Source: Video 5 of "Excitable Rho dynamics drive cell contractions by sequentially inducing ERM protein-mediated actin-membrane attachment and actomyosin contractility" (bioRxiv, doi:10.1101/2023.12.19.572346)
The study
The authors film single, unpolarised human endothelial cells (HT-HUVEC, hTERT-immortalised umbilical vein cells) plated sparsely on collagen-coated glass. With no directional cue, the cell edge moves out (protrusion) and in (retraction) at random. They use FRET probes for the small GTPases Rho, Rac and Cdc42 to compare local activity with edge movement.

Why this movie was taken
It is one of a set showing one cell per probe. This untreated cell stably expresses DORA-RhoA, a RhoA-based FRET probe. Left ("Localization"): probe fluorescence in grey, showing where the probe is. Right ("Activity"): FRET/CFP ratio of the same cell, a readout of RhoA activity, scaled 0.7 to 1.3; no colour bar is shown, but blue appears to be low and yellow high. Black is outside the cell mask. Widefield fluorescence, one frame every 25 s, clock 0 to 62 min. Scale bar 20 µm.

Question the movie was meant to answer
Where and when does the RhoA activity signal change in the cell, and how does it relate to local movements of the cell edge?

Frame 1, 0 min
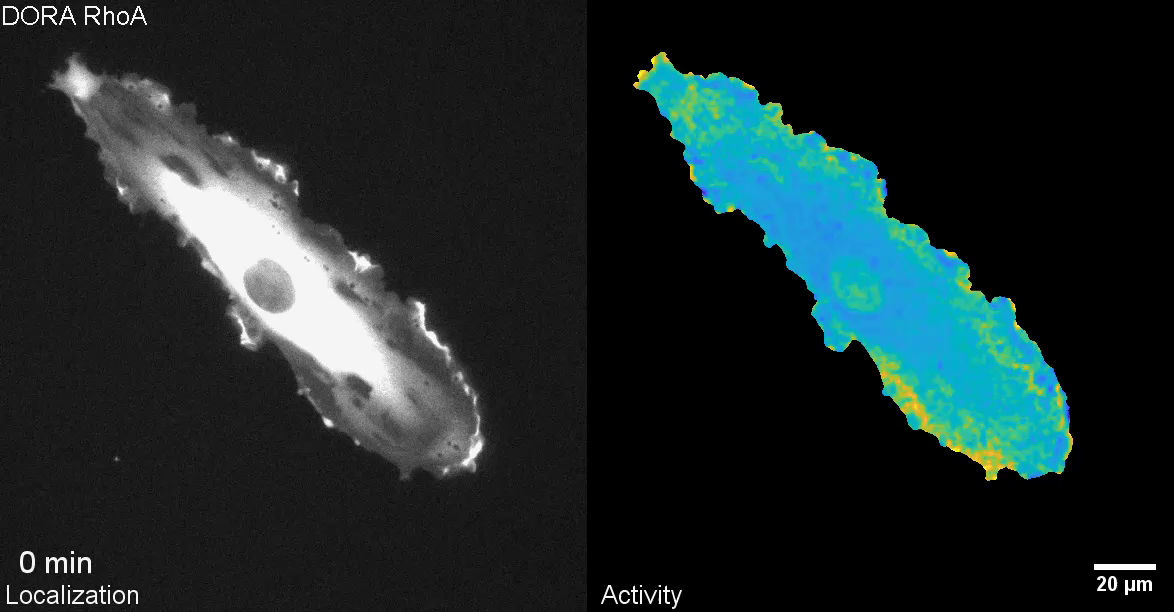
RhoA is a membrane-anchored switch: GEFs load it with GTP, GAPs turn it off, and GDI holds the inactive form in the cytosol. Active RhoA drives ROCK and myosin II contraction, which pulls the edge in, but it also activates the formin mDia, which builds actin filaments and can support protrusion. The movie asks which of these movements local RhoA activity accompanies in a cell with no directional cue. The DORA probe reports this switching as a rise in FRET/CFP ratio. Ratioing corrects for much of the difference in thickness and probe amount, but not all: the study's authors warn that cell geometry artificially raises this small-range probe's ratio near the edge. Changes over time are therefore safer evidence than the edge-to-centre gradient.

The cell is already spread and elongated, with a tapered end and a broader one. Probe is brightest in the thick cytoplasm around the nucleus, yet the ratio there is low, as expected if much of that probe is inactive and cytosolic, with geometry probably contributing. RhoA activity is instead concentrated in a band several micrometres deep along one flank of the broad end, with smaller patches elsewhere around the periphery. The opposite flank and tip of the broad end carry bright probe-rich folds, probably ruffles, where the ratio is mostly low to moderate with narrow high spots; thin rims are prone to ratio noise. The scalloped margin suggests many small, independent edge domains, but one frame cannot show which are advancing or retracting.

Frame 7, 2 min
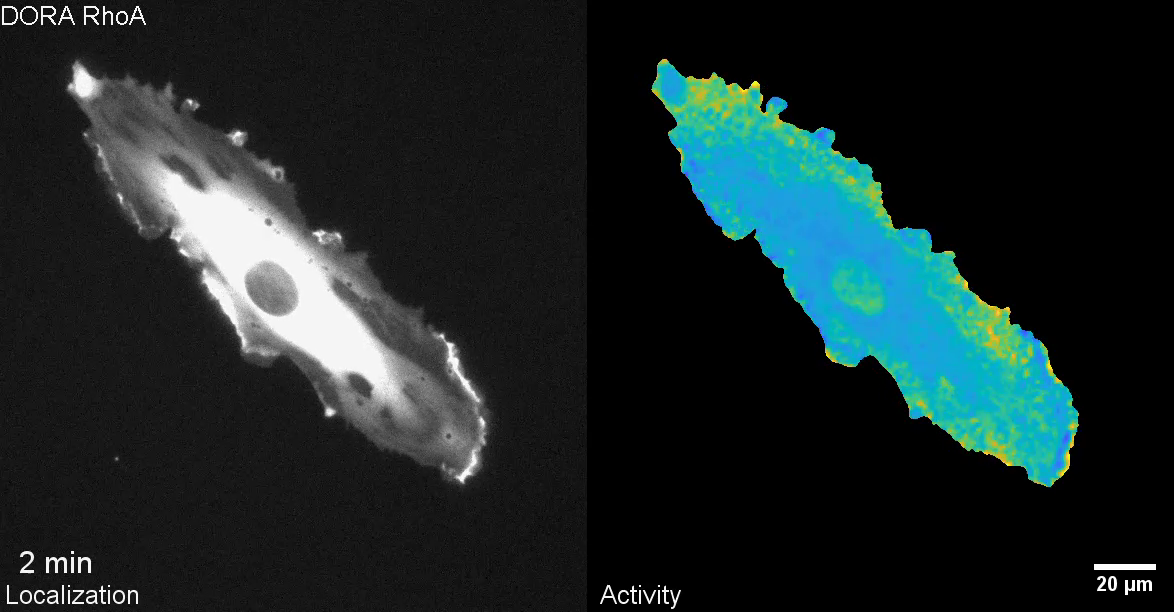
RhoA signalling has changed sides of the cell within about two minutes. The active band along one flank of the broad end broke up and faded to scattered spots while that margin drew in by a few micrometres and lost its pointed lobe. Meanwhile, active RhoA built up over the opposite flank, reaching several micrometres inside the edge, and along the same side near the tapered end. There the margin has also receded slightly, leaving spikes and small knobs that are probably adhesion remnants and collapsed folds.

By contrast, the flank between the tapered end and the nucleus spread outward behind a thin, probe-rich rim, filling notches, with mostly low RhoA activity; the broad tip also crept forward with a low-ratio border. So far activity accompanies retraction, fitting ROCK–myosin pulling, though high activity at a withdrawing edge does not prove cause. The fading band suggests GAPs switch RhoA off locally within minutes. The tapered tip is an exception: it shortened, yet its ratio is now low.

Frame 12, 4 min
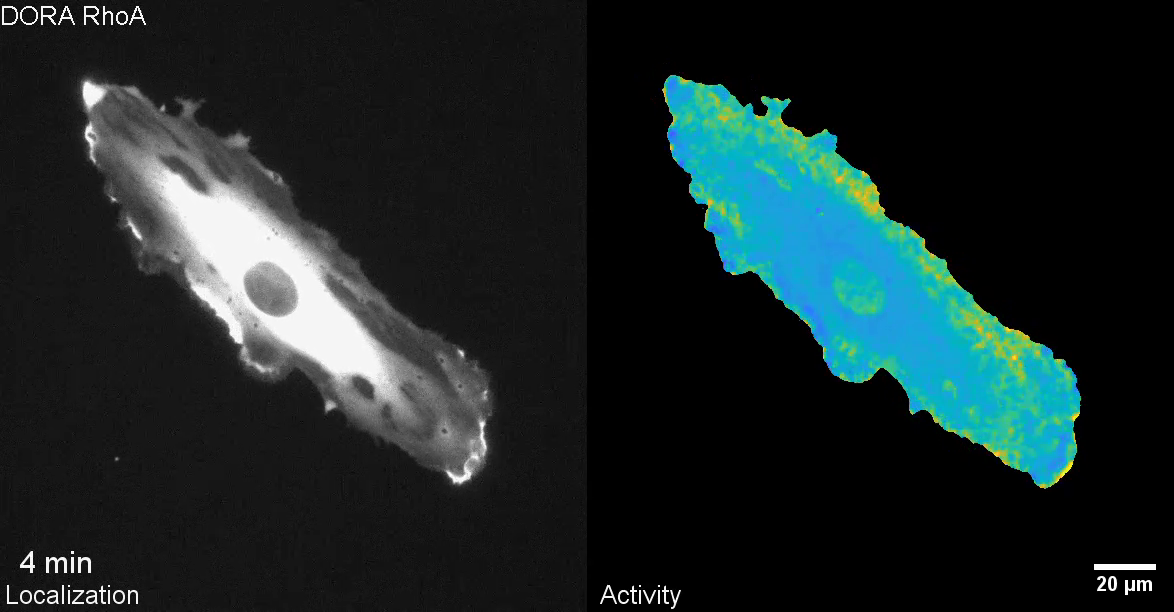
RhoA activity now stays on one side of the cell, and most of that flank keeps withdrawing. Active RhoA persists several micrometres deep at the broad end, where the margin drew in by about 4–5 µm. Just beyond it, toward the broad tip, the probe-rich, mostly low-activity fold broke into knobs while the edge there moved out by up to about 5 µm, so neighbouring domains of one flank can move in opposite directions. Along the tapered half, activity waned beside the tip but intensified nearer the nucleus, so the active zone shifts while retraction continues. A knob near the nucleus was absorbed, and others were left on stalks, probably because adhesions held while the cortex pulled away. Their low ratio suggests contraction is driven from the band behind them.

The opposite flank kept spreading: lobes beside and above the nucleus enlarged and a notch filled behind a mostly low-ratio rim. Small active patches appeared a few micrometres inside these lobes, the strongest where the edge barely advanced; whether they foreshadow retraction is untested. The tapered tip shortened further with low activity, perhaps pulled by contraction elsewhere.

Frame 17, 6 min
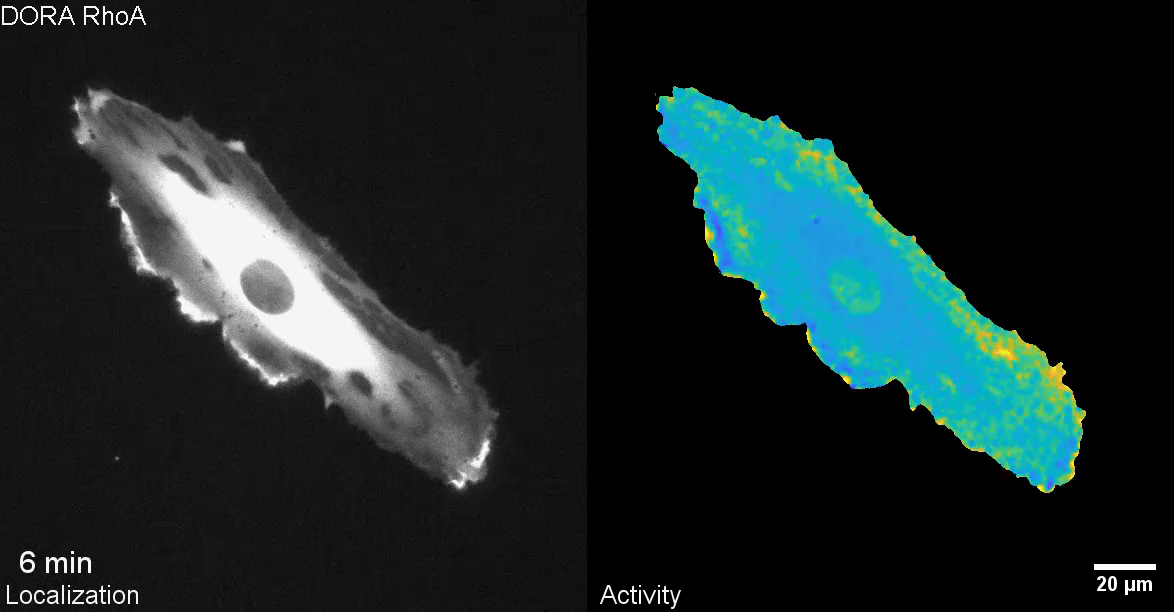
RhoA-linked retraction is narrowing to two hotspots on the receding flank, while the opposite flank keeps protruding. At the broad end, active RhoA persisted several micrometres inside and rose at the adjoining corner as a probe-rich rim there broke up and withdrew roughly 4 µm, leaving spikes. Along the tapered half, the cortex absorbed the forked knob, so its tether probably let go; RhoA activity fell nearer the nucleus and now centres beneath the remaining knob.

Lobes opposite advanced several micrometres. Just behind their probe-rich rims lies a low-activity strip, consistent with RhoA being suppressed where actin, probably Rac-driven, pushes the membrane. The very thin high-ratio border could be RhoA feeding mDia, or an artefact of the edge moving between exposures. The patch inside the upper lobe persisted while that edge advanced, so it did not foreshadow retraction within two minutes. The tapered tip shortened again, but its side bulged outward with low activity.

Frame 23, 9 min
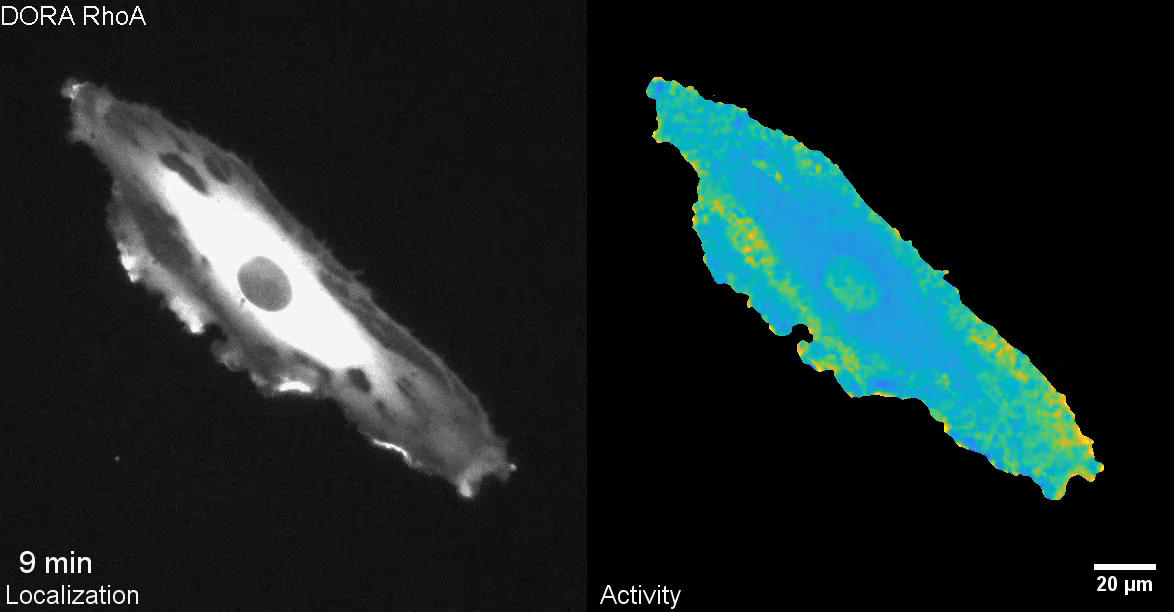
RhoA activity is moving along the receding flank. In the tapered half, the hotspot faded within about a minute; the knob above it was absorbed and that margin smoothed, so the signal seems to switch off as local retraction finishes. At the broad end, the two hotspots merged into a band that extended toward the tip, while the corner withdrew about 5–7 µm and flattened. This strengthens the link with ROCK–myosin pulling. Beyond the band, the tip corner grew outward and now ends in a narrow, high-ratio knob, perhaps still anchored by adhesions.

On the opposite flank, RhoA activity has intensified and spread into an inland band behind the lobes. The low-activity strip near the upper lobe's edge disappeared and its rim broke into bright clumps, though the margin still gained a few micrometres. Protrusion may be giving way to contraction, but retraction has not clearly begun. A new probe-rich, low-ratio rim formed farther toward the broad end. The tapered tip reversed, extending about 6 µm with mostly low activity.

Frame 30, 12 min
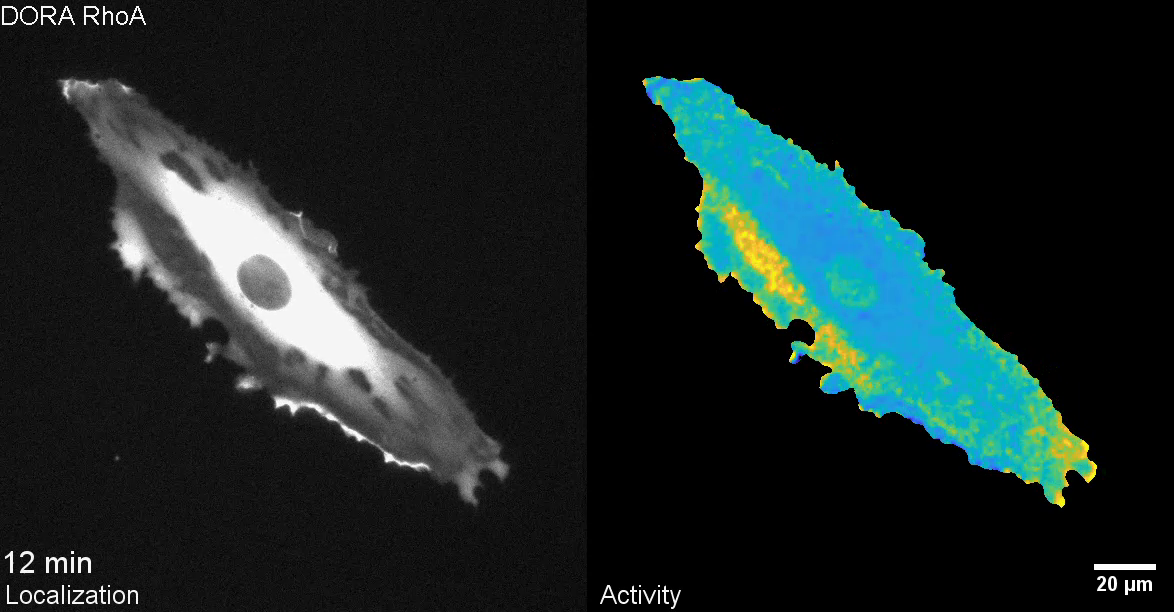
RhoA activity has tipped the formerly protruding flank into retraction. The inland band behind the two lobes strengthened steadily through these three minutes. The lobe nearer the broad end drew back several micrometres, leaving knobs on stalks, probably held by adhesions. The upper lobe, beside the strongest activity, has receded only slightly. The inland patches therefore did precede retraction, but by minutes, perhaps because myosin tension must build against adhesions; RhoA amount matters less than this local context.

Next to the retracting lobe, the margin toward the broad end advanced up to about 7 µm, merging separate rims into one probe-rich, low-activity front, consistent with Rac-driven protrusion.

Across the cell, RhoA activity faded from most of the receding flank and shrank to the broad tip. Beside the nucleus, that flank pushed out a small, low-activity ruffle, as if loss of contraction permits protrusion. Near the tapered tip, one side withdrew without high activity, again an exception.

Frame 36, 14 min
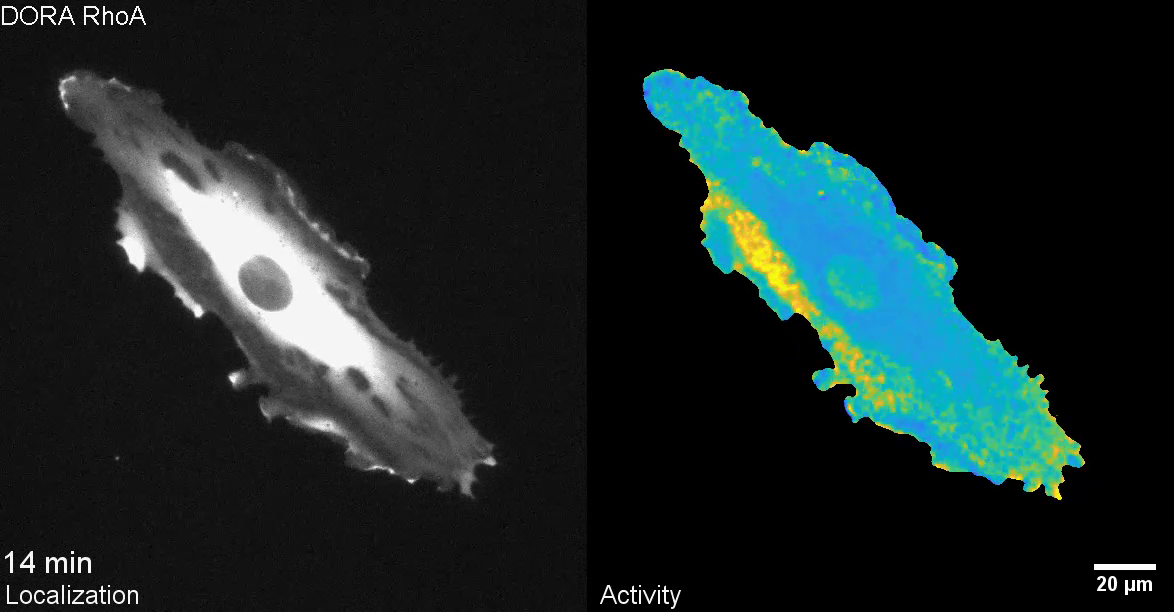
RhoA has now persisted for minutes on the newly retracting flank, while the side that lost RhoA activity switches to protrusion. On that quiet side, the small ruffle beside the nucleus grew into a broad front reaching into the tapered half. It advanced roughly 5–8 µm behind a probe-rich, low-activity rim, which is now breaking into clumps. This supports the idea that releasing contraction permits protrusion, probably driven by Rac.

On the opposite flank, the active band intensified beside the upper lobe and the margin drew in, most strongly between the two lobes. The forked knob there thinned to a spike and was absorbed, probably as its adhesion released; its neighbour became stalked.

The front toward the broad end kept advancing, by up to about 8 µm, and moved on toward the broad tip behind a low-activity rim. It slowed only beside the retracting lobe, where patchy RhoA activity spread behind it, which may foreshadow retraction. The broad tip shortened by several micrometres even as its activity fell, so withdrawal may outlast the signal. The tapered tip broadened with low activity.

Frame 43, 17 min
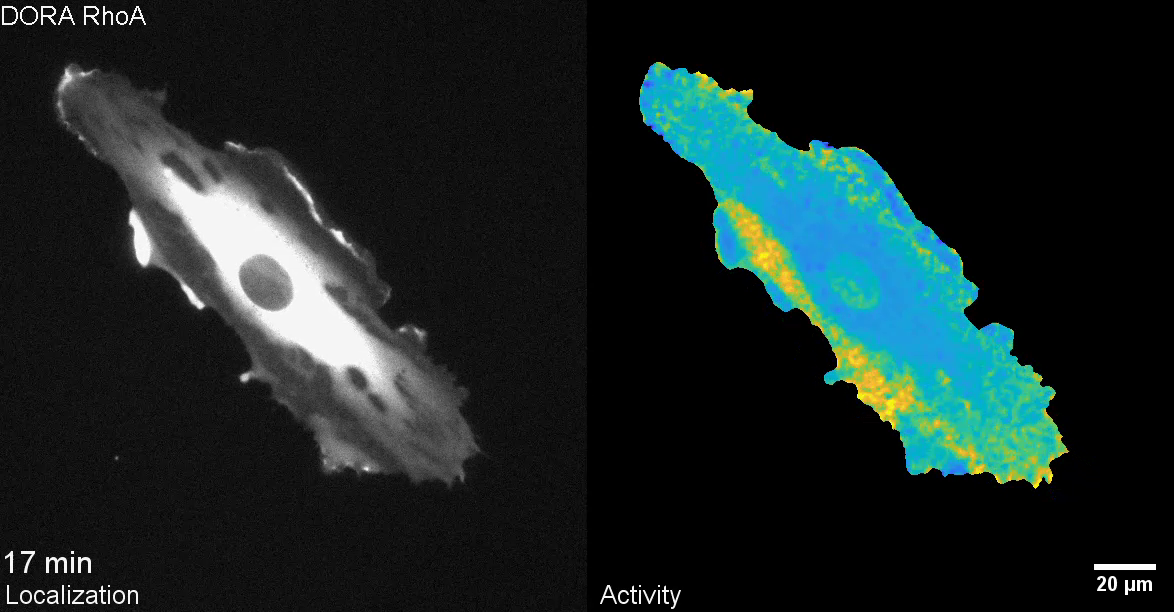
RhoA activity on the retracting flank is moving toward the broad end, and the edge follows. The zone there that was patchy merged over about two minutes into a strong band. The margin in front of it then drew in several micrometres, absorbing its scalloped lobe, so the earlier hint that this patchy activity foreshadowed retraction holds for this segment. Just beyond it, however, a low-activity corner pushed outward several micrometres, showing how local these domains are. Beside the upper lobe, the band narrowed and weakened slightly while the edge withdrew farther; probe-rich, low-ratio folds remain outside it, probably collapsed membrane.

On the opposite flank, protrusion continued: the clumped rim re-formed as a nearly continuous probe-rich, low-activity front, advanced, and was joined by a new ruffle toward the broad end. Its earlier break-up therefore did not mark a switch to retraction. Patchy, moderate RhoA activity behind it could be early contractile signalling or mDia-linked support. The broad tip shortened by about 5 µm with patchy, moderate activity that recovered slightly, so its withdrawal now fits local RhoA-linked contraction.

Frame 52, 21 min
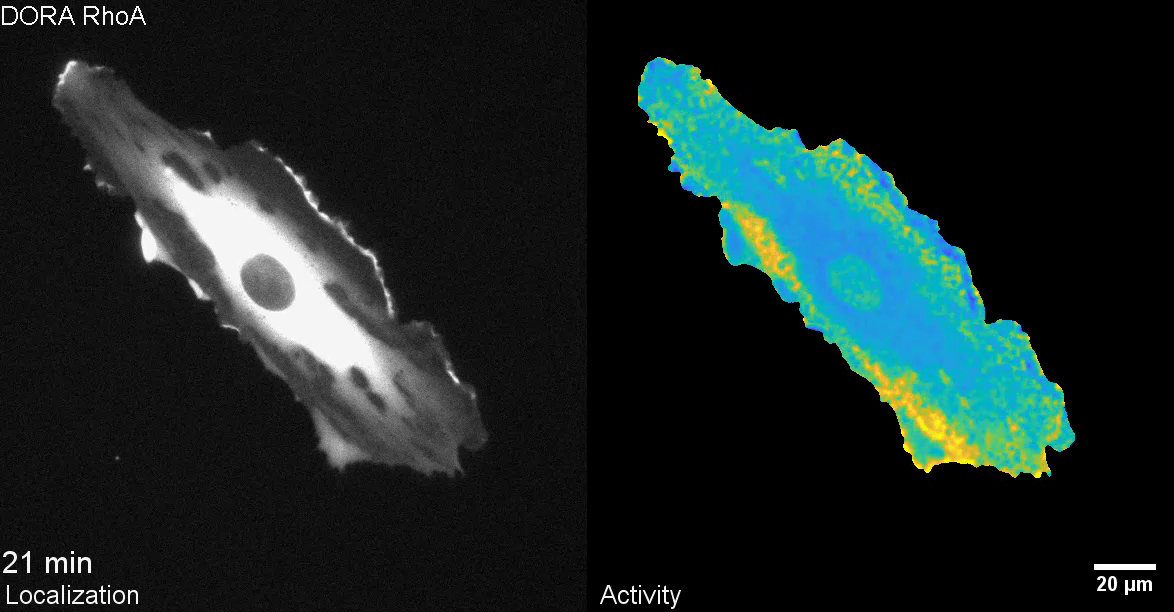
RhoA activity keeps travelling along the retracting flank toward the broad tip. The band switched off at its end nearest the nucleus, after the knob there was absorbed and the margin smoothed, while its front spread into the corner that had just protruded with low activity. That corner stopped advancing and narrowed to a point, probably held by an adhesion as ROCK–myosin tension rises around it. The separate band beside the upper lobe persists but is shrinking.

On the opposite flank, protrusion is spreading the same way: the new ruffle filled its notches and advanced several micrometres to the side of the broad tip behind a mostly low-activity rim. Behind the older front, inland RhoA activity rose modestly as its rim became beaded, possibly an early contractile switch, though this front has not retracted.

At the tapered end, a narrowly active projection was pulled in while the other side bulged outward with a mostly low-activity interior, so edge domains remain independent.

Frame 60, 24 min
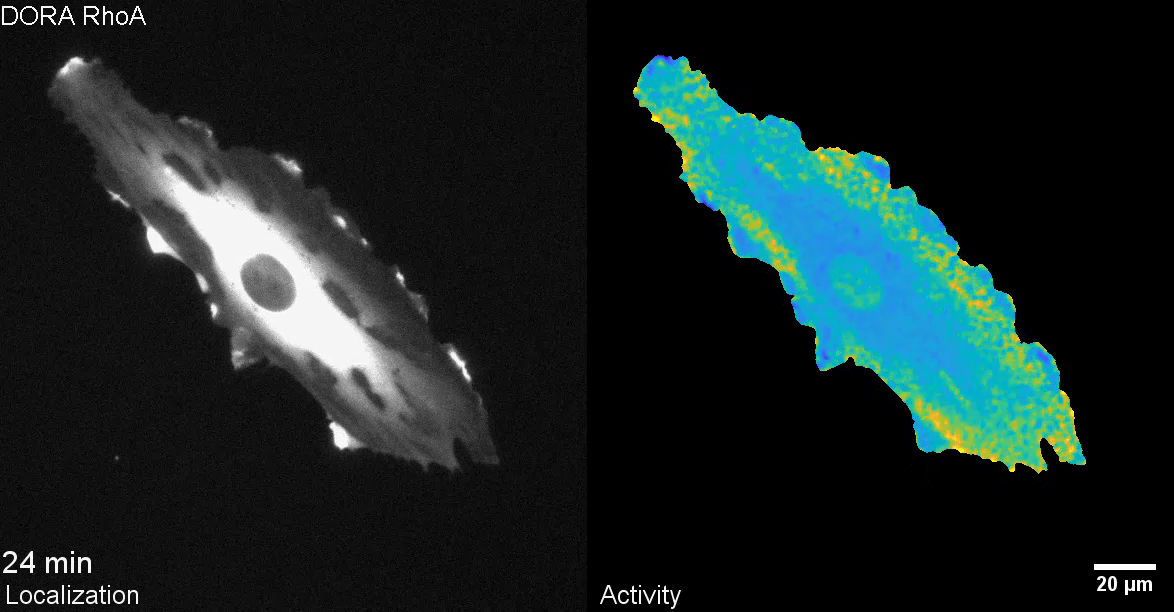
RhoA switch-off is again followed by protrusion. Where the retracting flank's band had ended near the nucleus, the cortex pushed out a low-activity ruffle of roughly 8 µm within about two minutes, consistent with released contraction allowing Rac-driven actin growth. The remaining band shrank toward the broad tip; the margin there straightened, and its pointed corner drew in several micrometres, collapsing into a probe-rich, low-ratio knob. The band beside the upper lobe weakened further.

On the opposite flank, RhoA activity spread into a patchy inland band from beside the nucleus toward the broad tip while the continuous rim broke into separate ruffles. Net movement is mixed: the margin receded slightly nearest the tapered half, yet the notch toward the broad end filled outward. This resembles the earlier inland activity that preceded retraction by minutes, but the flank has not clearly switched.

The broad tip extended a prong several micrometres beside a slit, and it now carries active patches, so RhoA activity can also accompany recent protrusion, perhaps through mDia.

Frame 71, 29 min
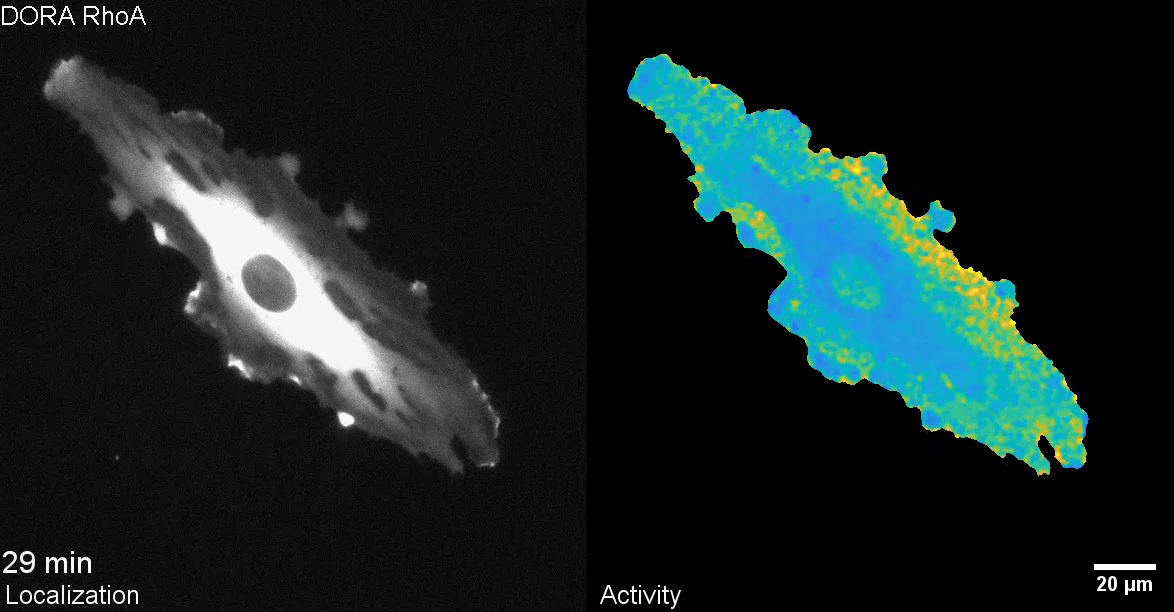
RhoA activity has now tipped the middle of the flank that protruded over recent minutes into retraction. The patchy inland band was there before the edge withdrew, then grew stronger and reached the margin as the cortex drew in several micrometres. Low-activity ruffles were left as knobs. One first pushed about 4–5 µm outward, then held its place on a narrowing stalk while the margin withdrew on both sides, probably because adhesions anchor it. As on the other flank earlier, the signal led retraction by minutes and then rose with it, consistent with ROCK–myosin tension building before the edge gives way.

Across the cell, the exchange is reciprocal. The band toward the broad tip faded within about three minutes and its knob was largely absorbed. The margin from the nucleus toward that tip then pushed out low-activity lobes by about 6–8 µm, consistent with released contraction allowing Rac-driven actin growth. The older band nearer the tapered half shrank to a patch.

The prong at the broad tip broadened and its slit nearly closed while active patches persisted inside, so RhoA activity does not always mean local withdrawal.

